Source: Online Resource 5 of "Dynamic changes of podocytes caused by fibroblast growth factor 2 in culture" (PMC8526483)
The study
The authors grow podocytes, the visceral epithelial cells of the kidney glomerulus, from glomeruli of male Sprague Dawley rats. The culture medium contains all-trans-retinoic acid, and by day 6 of subculture the cells form a confluent layer with cell bodies and branching primary processes that interdigitate with those of neighbours. They then add FGF2 at different concentrations and examine the cells.

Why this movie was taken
It is the 10 ng/ml FGF2 condition in a time-lapse set that also includes an untreated control and a higher dose. It is a single panel in phase contrast, unlabelled, so there are no fluorescent markers; foot processes are too small to recognise this way. It covers 48 h, from day 6 to day 8 of subculture, with one image every 10 min, viewed at 15 frames/s. No clock is printed. Scale bar 50 µm.

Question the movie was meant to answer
How do the cell bodies and primary processes of podocytes behave over 48 h in the presence of 10 ng/ml FGF2?

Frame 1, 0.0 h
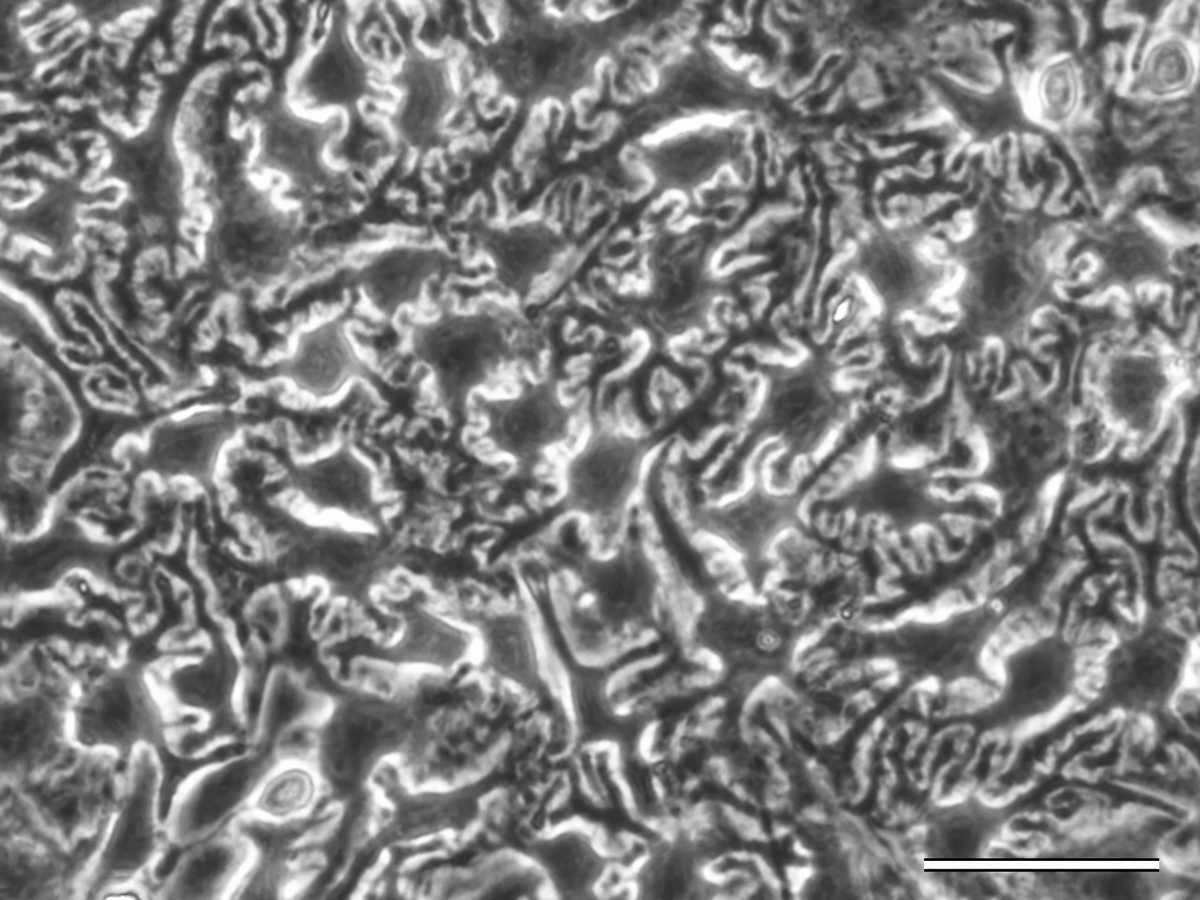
These rat podocytes are confluent and well differentiated, and at the moment FGF2 exposure begins they form an interlocking epithelium. Dark, thick cell bodies lie among branching, winding primary processes, and bright phase halos trace the steep edges where processes of neighbouring cells fold into one another. In the glomerulus, podocytes wrap the capillaries in the same way: primary processes, stiffened mainly by microtubules and intermediate filaments, carry actin-based foot processes joined by slit diaphragms, which form part of the filtration barrier. Retinoic acid in the medium probably helps hold this differentiated state; foot processes and slit diaphragms cannot be judged here.

The experiment asks whether 10 ng/ml FGF2 alters this arrangement. In other cells, FGF receptors signal through Ras–MAPK and PI3K to drive division, motility and cytoskeletal remodelling, so the processes could retract, extend or rearrange, and the cell bodies could begin to move.

The layer is not uniform. In the close-up, some cells have smooth, simple outlines beside others with deeply folded borders, perhaps reflecting different degrees of maturation. A few rounded, halo-ringed cells sit on or within the layer; they may be loosely attached, dying or dividing, and one frame cannot decide. Movement cannot yet be assessed either.

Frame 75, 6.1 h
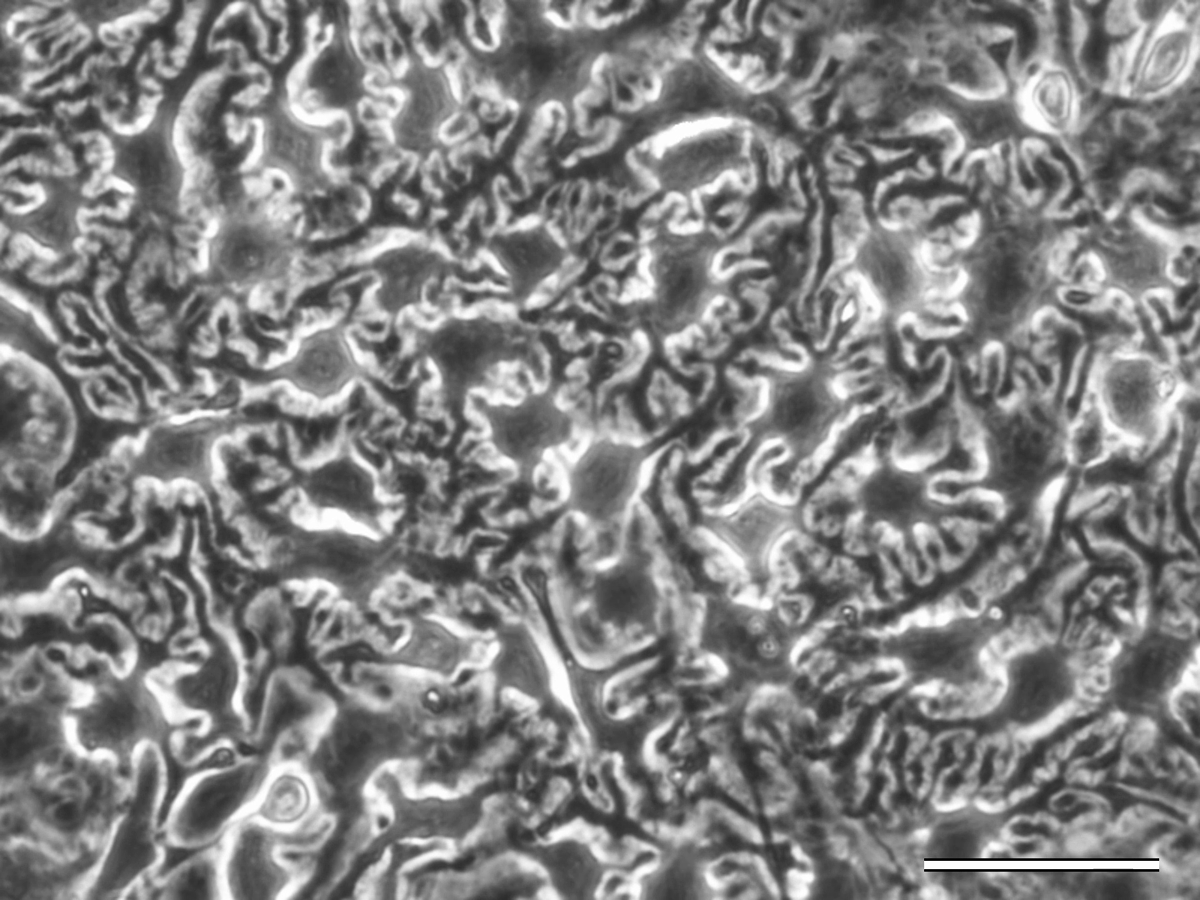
The podocytes hold their places in the first six hours of FGF2 and remodel mainly at their borders. Most cell bodies still have the same neighbours, and many individual folds can be recognised, so the interlocking layer is neither dispersing nor migrating as a sheet. Primary processes shift and change shape gradually: near the centre, the borders beside a long, straight process are modestly redrawn, while a nearby cell body gains a sharper, angular outline. One cell toward the right edge loses much of its ruffled margin and becomes smoother.

These local changes probably reflect actin turnover and adhesion adjustment, with microtubules and intermediate filaments keeping the main processes in place. Podocytes in the untreated control movie redraw their borders at least as quickly over the early hours, so normal turnover is enough to explain them and no FGF2 effect is visible yet.

The rounded cells noted earlier persist without visibly splitting, and one at the upper right elongates. Such long persistence makes mitotic rounding unlikely; they are more probably loosely attached or dying cells.

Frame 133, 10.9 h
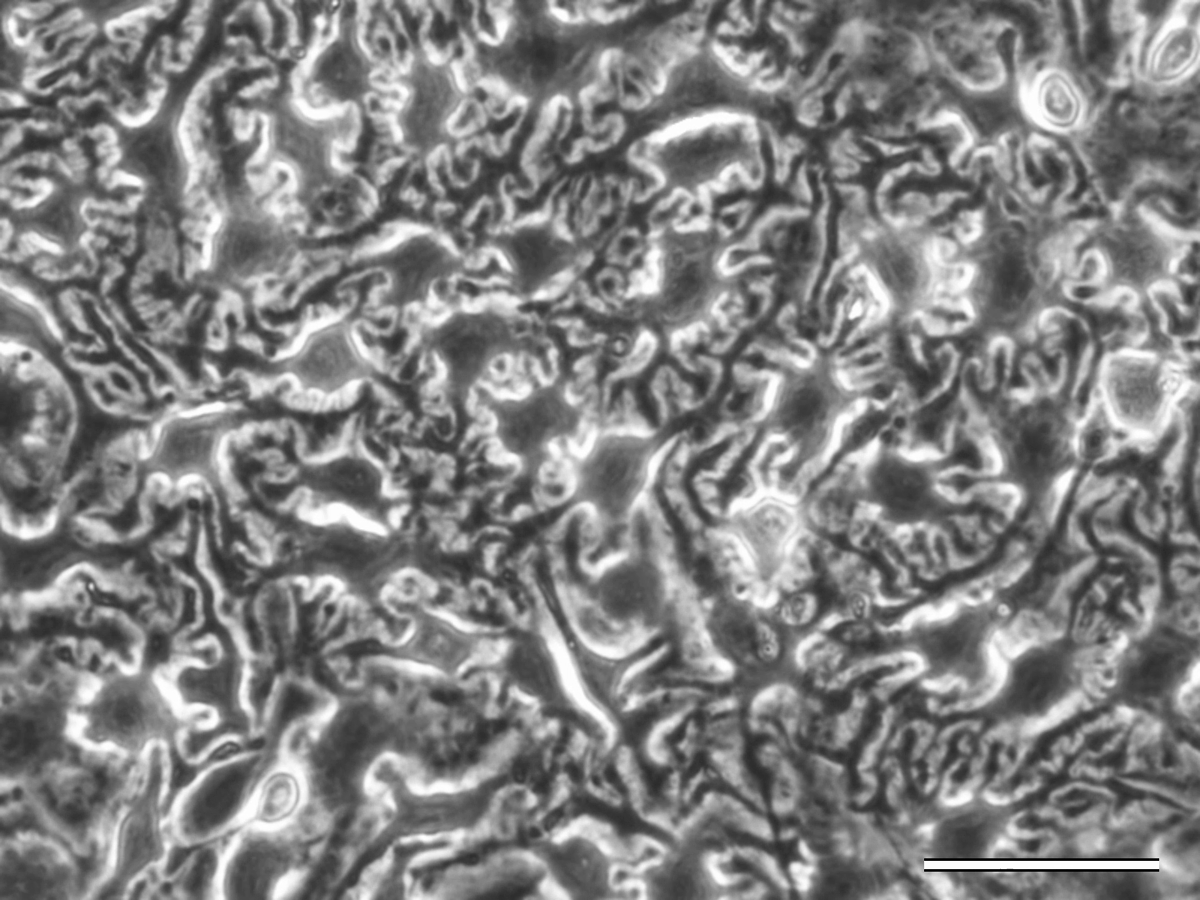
The podocyte layer remains anchored through 10.9 h, while individual cells reshape their borders. Most cell bodies keep their neighbours, so 10 ng/ml FGF2 has not yet triggered visible dispersal or sheet migration.

The clearest change is in the star-shaped cell right of centre: its body gradually narrows into a compact, more granular wedge with a stronger halo, as expected if it thickens while drawing in its margins. Actomyosin contraction with local loss of adhesion could do this; early injury is an alternative, but the cell stays attached. Beside it, the neighbour's comb of folds becomes less regular, while a pale band to its left, probably a thin lamella lying between two thicker, darker processes or bodies, becomes smoother and more continuous, so folds are lost locally rather than across the layer.

Small ringed bodies below the star-shaped cell shift and regroup over hours, probably vacuoles. The larger rounded cells still do not divide, again arguing against mitosis. In the companion movie at 40 ng/ml, fine folds are already being lost across the layer by this time; here their total length has not fallen, so any response to the lower dose is slower or weaker.

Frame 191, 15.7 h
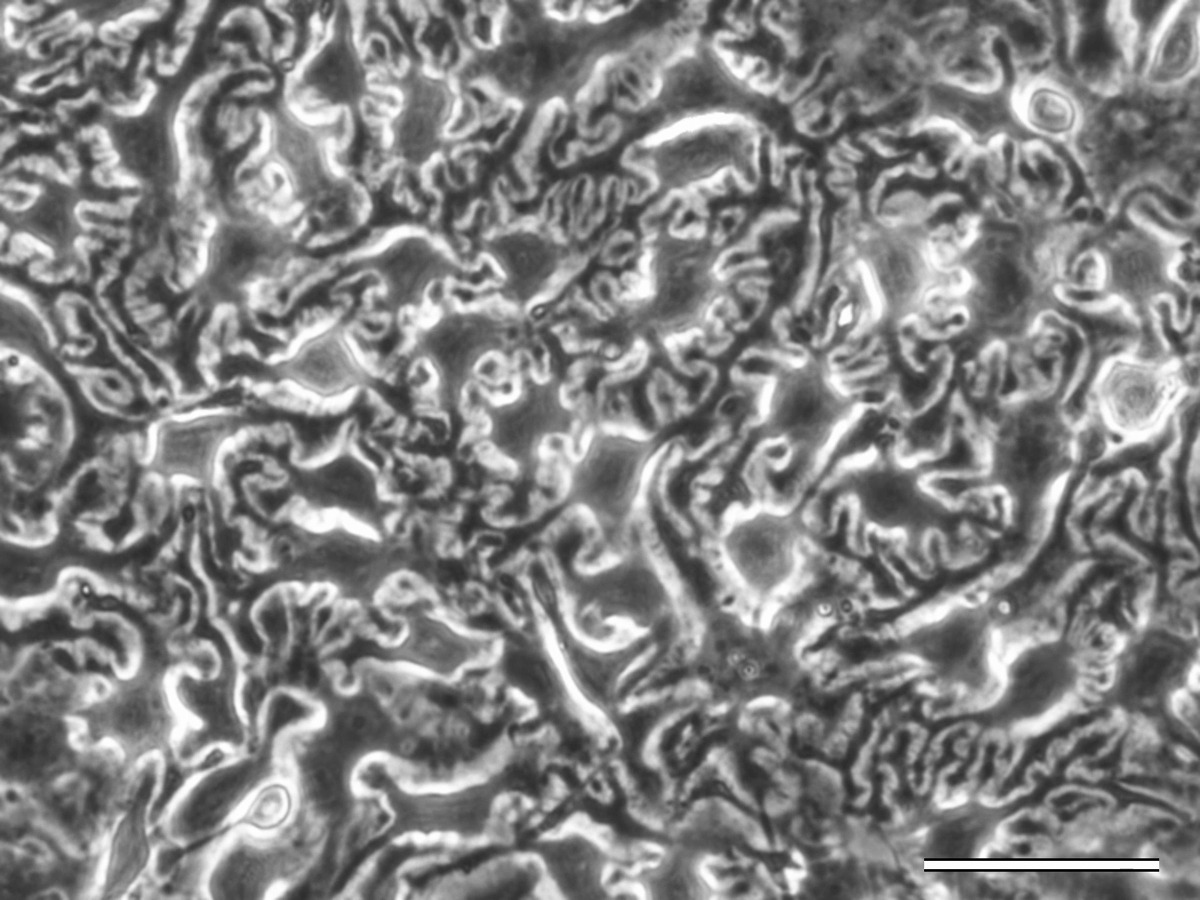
The podocyte layer stays anchored and interdigitated while single cells change shape in opposite directions. The star-shaped cell, a bright granular wedge at 10.9 h, gradually becomes a darker, smoother body with a broad halo by 15.7 h. This partial recovery makes the early injury suggested before less likely; a reversible change in contraction, thickness and adhesion fits better. The polygonal cell at the right edge instead rounds up and gains a thicker halo, probably as its margins contract and detach; it has not come loose or divided.

Left of the star-shaped cell, the pale band steadily narrows, probably as a thin lamella is drawn in or covered by the thicker processes on either side. Meanwhile, the neighbour on the star-shaped cell's other side sharpens its comb into fewer, taller and more distinct fingers, so borders are being reshaped as well as simplified.

The large ringed body below the star-shaped cell, about 7 µm across, keeps its round outline to 14.6 h, buckles by the next image and fades within half an hour. Such a sudden loss, after hours of persistence, suggests a vacuole that emptied or burst rather than slow border remodelling.

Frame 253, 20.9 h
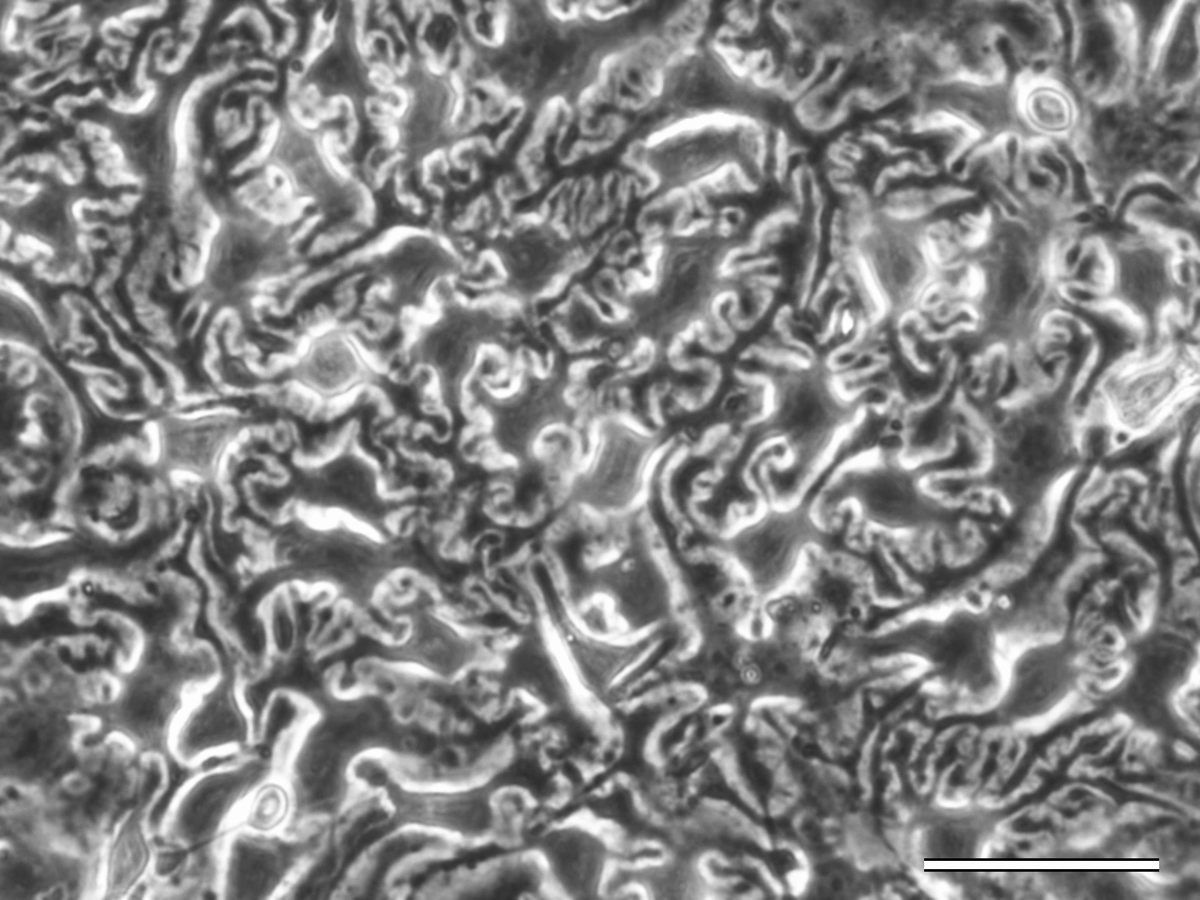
The podocytes remain anchored and interdigitated at 20.9 h, and two cells that had contracted now relax. The star-shaped cell continues the recovery seen earlier: from about 17.5 h its body darkens, its halo thins and its rounded outline gains tapering corners, consistent with flattening and renewed adhesion. Beside its lower edge, a pale, speckled zone widens among the folds, perhaps a thin lamella, though its owner is unclear. Just above, a tight curl of border opens into a longer hook, so process edges are still being redrawn.

The right-edge cell, rounded at 15.7 h, becomes angular from about 18.3 h and then elongates with streaks inside. It probably respreads under tension, making its rounding reversible rather than the start of detachment or division, although its persistent brightness suggests it is still thick. Meanwhile, the polygonal body near the centre narrows and gains a stronger halo, so contraction and spreading remain out of step between cells. This looks like local adhesion and actomyosin turnover, without a coordinated response attributable to FGF2.

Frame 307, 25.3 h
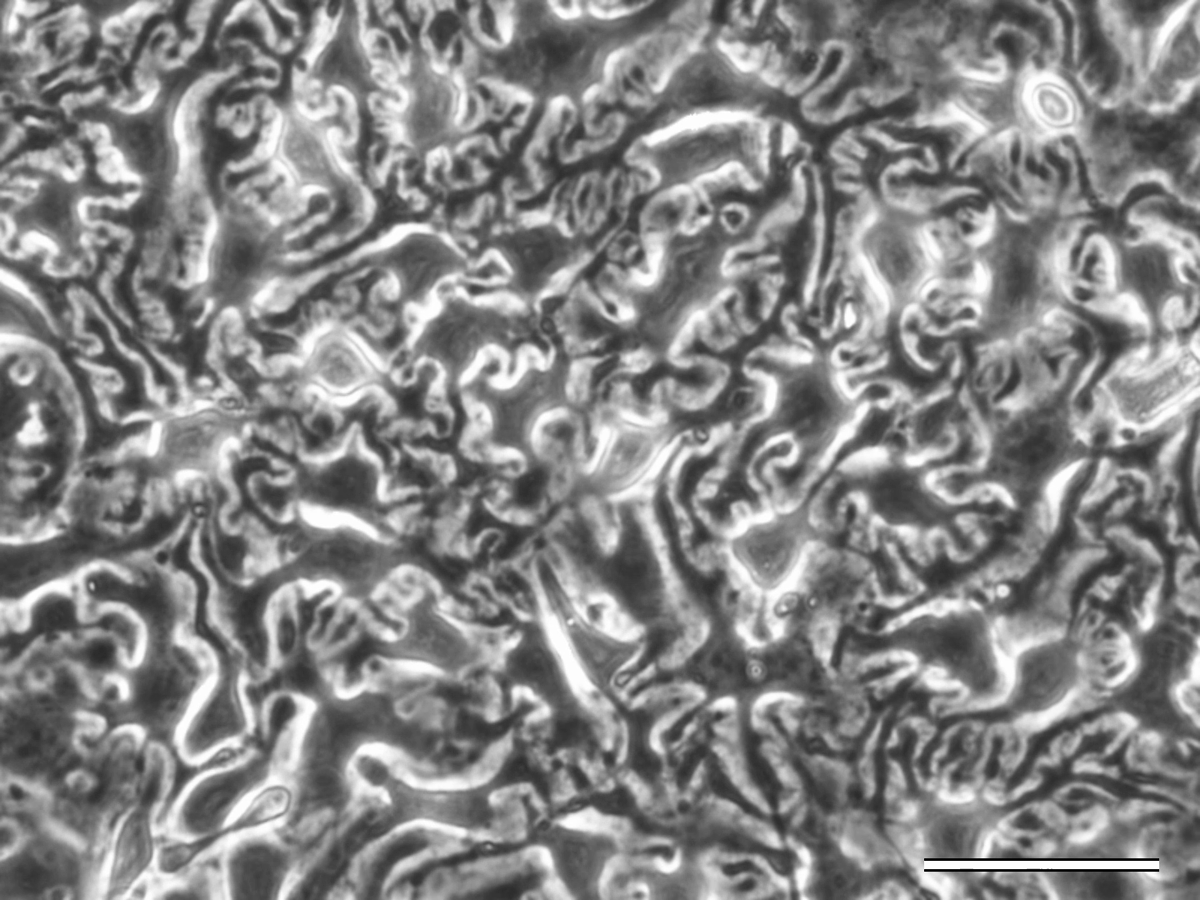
The podocyte layer stays anchored, but the star-shaped cell contracts again, so the recovery I described was temporary. From about 22.3 h its body pales and its tapering corners shorten, and by 25.3 h it is a compact triangle with a sharp halo. Repeated thickening and relaxation suggests fluctuating actomyosin tension and adhesion. The polygonal cell near the centre keeps narrowing into a bright, oblique wedge, and another to its left gains a crisper halo, so several cell bodies are now contracting, though not in step.

Processes remodel too: below the central cell, a straight, slender process bends into a hook with a small loop at its tip by 23.1 h, probably as it loses tension or partly retracts.

The rounded cell at the lower left elongates into a club drawn out along its thin tether, and the far end of the tether swells into a second, smaller bulb. The tether is therefore probably this cell's own process, anchored at its tip, and cytoplasm is beginning to enter it. The cell is attached and probably alive, weakening my earlier suggestion that it was dying. Its counterpart at the upper right stays rounded. None of these events is co-ordinated across the layer as a direct FGF2 response might be.

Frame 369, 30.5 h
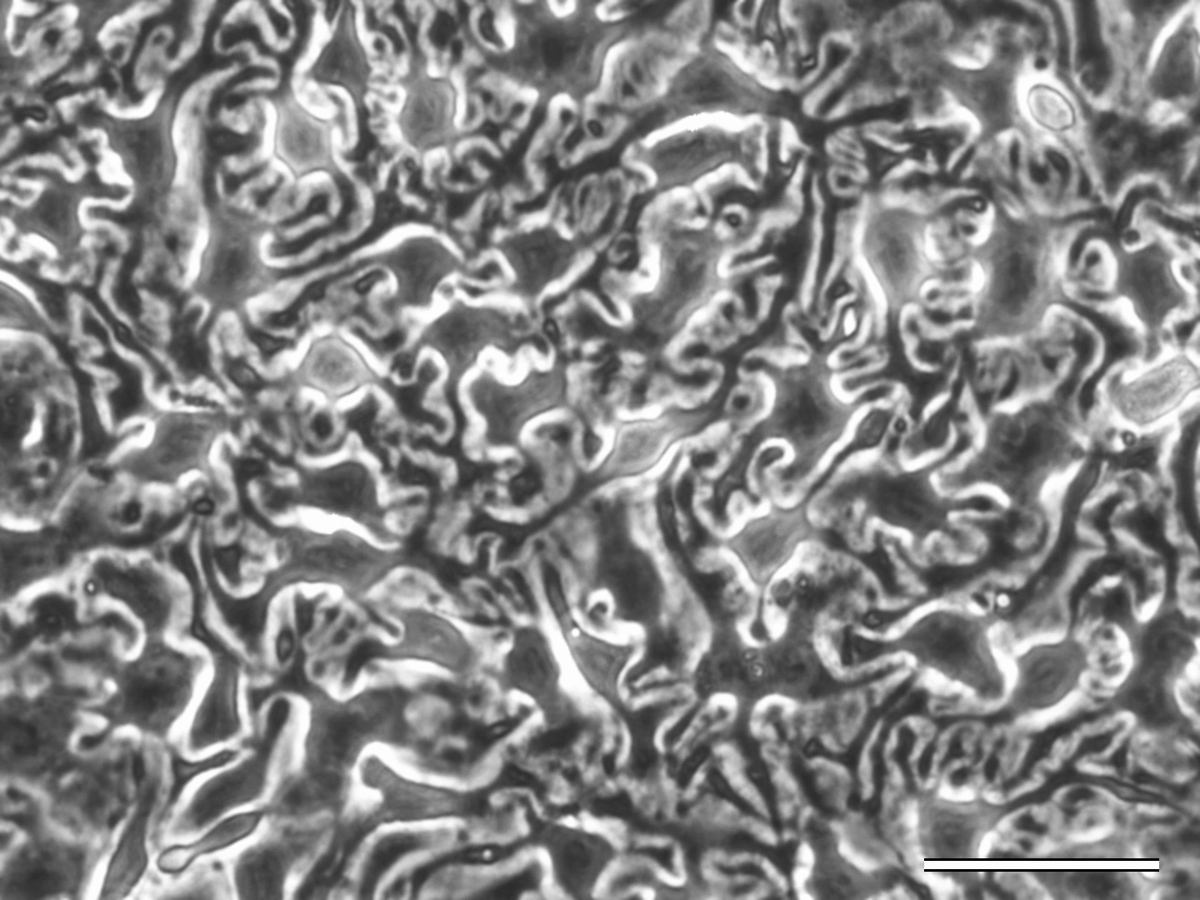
The podocytes stay anchored and interdigitated, while several bodies that had contracted now flatten again. The central cell stretches from a bright wedge into a slender spindle running into processes at both ends. Its neighbour toward the left edge darkens by about 28 h. The star-shaped cell starts its second relaxation later: near 29.6 h its halo weakens and its corners draw out again into processes. Renewed adhesion with lower cortical tension would explain this, and its repetition strengthens the case for reversible contractility over injury. One body at the lower right moves the other way and condenses into a compact oval. Image contrast jumps across the whole field near 26.3 h, so crisper outlines, as in two bodies at the upper left, are not by themselves evidence of contraction.

The lower-left tethered cell moves its contents along its own process. Between about 26 and 29 h it is a dumb-bell, with a bulb at each end of the tether; by 30.5 h the original end has thinned to a spindle while the far bulb and the neck between them widen.

Below the central cell, the hooked process loses its tip loop, and a separate curl just above it tightens. The comb beside the star-shaped cell is simplifying: about three broad folds remain where there were about seven at the start, probably as neighbouring fingers merge or withdraw.

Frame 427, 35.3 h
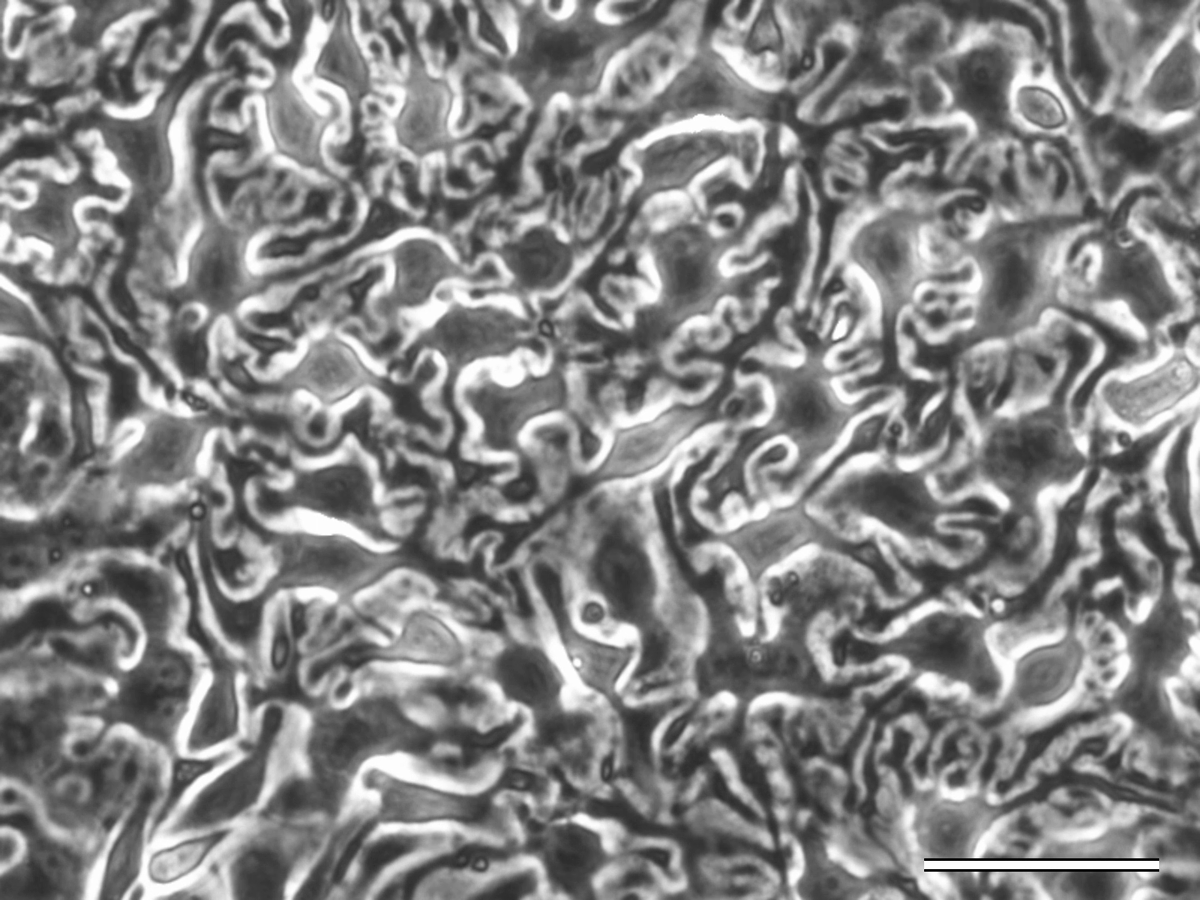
The podocytes still hold their neighbours at 35.3 h, and contraction, spreading and process remodelling continue side by side. The star-shaped cell extends its relaxation: its arms lengthen and its body spreads into a broader, lower-contrast form. The central spindle also widens while keeping its end processes, as expected if both are regaining adhesion. The body below and left of the central cell does the reverse, condensing from about 34 h into a pale, sharply outlined wedge.

The tethered lower-left cell completes a move along its own process. Its two bulbs merge by about 32 h, and by 35.3 h it is a single club whose thick end lies where the tether's tip was, roughly 20 µm from the body's position at 25.3 h, trailing a tapering tail toward the old site. Anchoring at the tip while the rear contracts would pull the body across in this way, much as migrating neurons draw the cell body into a leading process.

Toward the right edge, a broad loop of process narrows stepwise to a slim hook, while the neighbouring dark body extends a broader arm above it. Probably one cell withdraws membrane as the other advances, though ownership of the loop is uncertain. The tightening curl below the central cell closes into an isolated ringed knob between about 33 and 35 h, suggesting that its tip has retracted or pinched off. The star-shaped cell's neighbour keeps simplifying its comb, now to about two broad folds.

